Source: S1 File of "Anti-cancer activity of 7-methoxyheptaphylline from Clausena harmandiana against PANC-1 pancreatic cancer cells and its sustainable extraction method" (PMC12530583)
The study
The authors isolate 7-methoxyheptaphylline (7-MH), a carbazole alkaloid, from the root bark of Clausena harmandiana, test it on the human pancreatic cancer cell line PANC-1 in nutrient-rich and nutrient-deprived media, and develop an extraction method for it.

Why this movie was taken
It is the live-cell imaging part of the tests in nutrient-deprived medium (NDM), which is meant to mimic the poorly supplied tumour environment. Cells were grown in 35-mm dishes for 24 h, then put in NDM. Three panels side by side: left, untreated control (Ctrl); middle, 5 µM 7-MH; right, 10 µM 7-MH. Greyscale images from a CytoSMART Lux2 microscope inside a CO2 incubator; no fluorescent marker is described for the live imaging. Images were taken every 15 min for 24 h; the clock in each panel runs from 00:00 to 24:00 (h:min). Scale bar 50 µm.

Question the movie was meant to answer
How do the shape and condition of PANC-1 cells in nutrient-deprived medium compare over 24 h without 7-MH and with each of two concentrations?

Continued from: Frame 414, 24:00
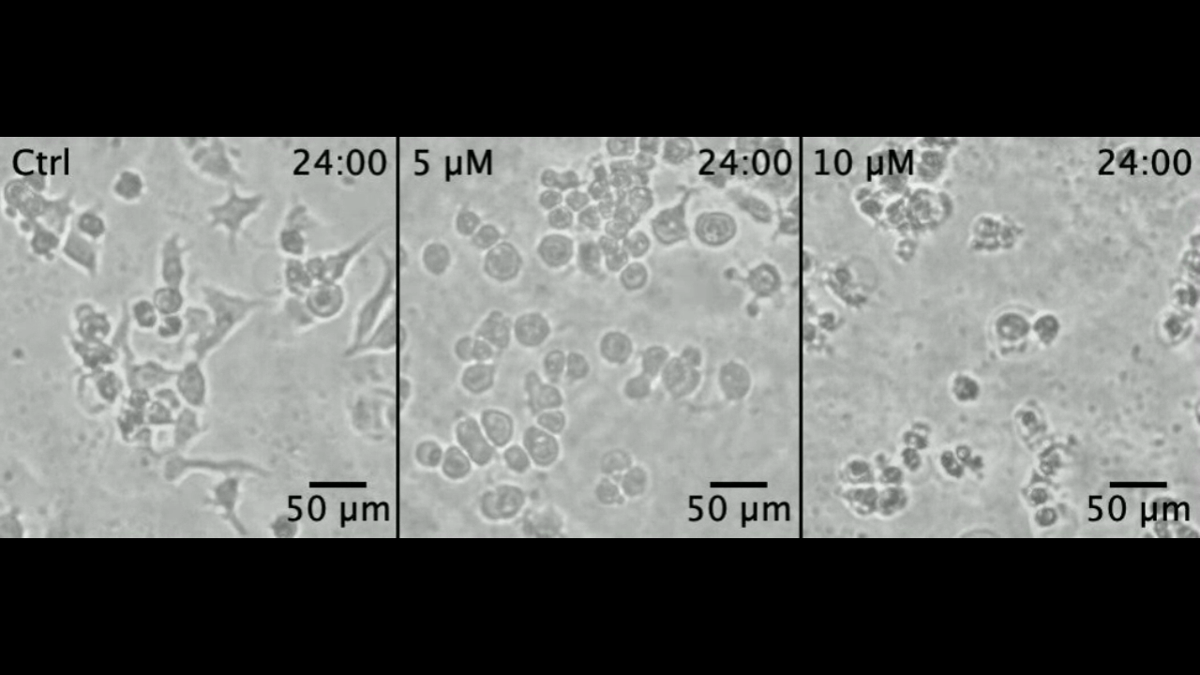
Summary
PANC-1 cells spend ATP on actin assembly, adhesion and ion pumping, so their shape reports whether starvation is being tolerated. In the first hours, cells in all three dishes remodelled their edges, and some controls retracted or blebbed, so starvation or the medium change alone disturbed them. From about 03:45 to 07:00 the dishes diverged. Controls went on extending spindles, sheets and long processes to 24:00, while individual neighbours broke into lobes, probably by apoptosis, and a few ballooned. At 5 µM, one cell divided by 00:45, its daughters apparently rejoining, and a giant cell split three ways from 04:00 to 04:45. Spreading then declined, and by 24:00 most cells were rounded but smooth and intact, with a few beginning to bleb. At 10 µM, the process linking the stretched pair shortened from about 70 to 12 µm by 05:15. Swelling began in one island by 08:30, with a large balloon from about 09:15, and more cells blistered from about 12:00. By 17:15 pale envelopes accompanied dense remnants in many cells. Most large envelopes were later lost, the first large balloon collapsing between 18:00 and 18:15, consistent with failed volume control followed by membrane rupture.

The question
The movie answers partly. The shape comparison is clear: at 11:00, 17:15 and 24:00, starved controls include many spread, angular cells alongside lobed dead ones. Cells at 5 µM are mostly rounded with smooth margins, and those at 10 µM are compact, then swollen (17:15), then largely condensed remnants (24:00). Shape change within the cell-covered area, compared with each dish's first two hours, fell below half by 4–6 h at 10 µM and by 10–12 h at 5 µM, but stayed above 60% in the control. This fits a dose-related loss of spreading and, at 10 µM, of integrity. Condition is less certain, because without a viability marker a rounded cell may be healthy, arrested or dying. The fields also differed at 00:00, there is one per dose, and without treated cells in rich medium, dependence on starvation is untested.

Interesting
1. At 10 µM, several cells condensed or became lobed before ballooning, and one balloon lasted about nine hours. This could be secondary necrosis after apoptosis, which in other cells can run through caspase-3 cleavage of gasdermin E (PMC5216131), or an oncosis-type death. Controls ballooned occasionally too, so 7-MH may hasten a starvation death rather than create a new one. I am confident of the sequence in some cells, not the pathway. Time-lapse with annexin V, propidium iodide and a caspase reporter, with and without caspase inhibition, would test it.

2. Cells at 5 µM lost spreading while mostly keeping smooth outlines. Adhesion or actin control may fail at a lower dose than survival, or these cells may only be dying later, as the blebs after 23:00 hint. I am moderately confident of the rounding. Paxillin and F-actin imaging, drug washout and longer recording would separate these. The rejoined daughters and the three-way split, two of whose products also rejoined by 07:00, occurred only at this dose, but two early divisions cannot show a drug effect; PANC-1 may simply carry such errors. Histone and tubulin labels in all dishes would tell.

3. Starved controls spread beside dying neighbours, even late in the run. Cell-cycle stage, autophagy capacity or nutrients released by dead cells might explain this. One round control cell also lay within or on a spread neighbour from about 05:15 until that sheet drew up around 19:00, and stayed smooth to 24:00. It may be entosis, which glucose withdrawal promotes in breast carcinoma cells (PMC9402552), or simple overlap. The heterogeneity is clear but its cause is speculative. Autophagy reporters, two-colour cell mixtures and dead-cell-conditioned medium could test it.

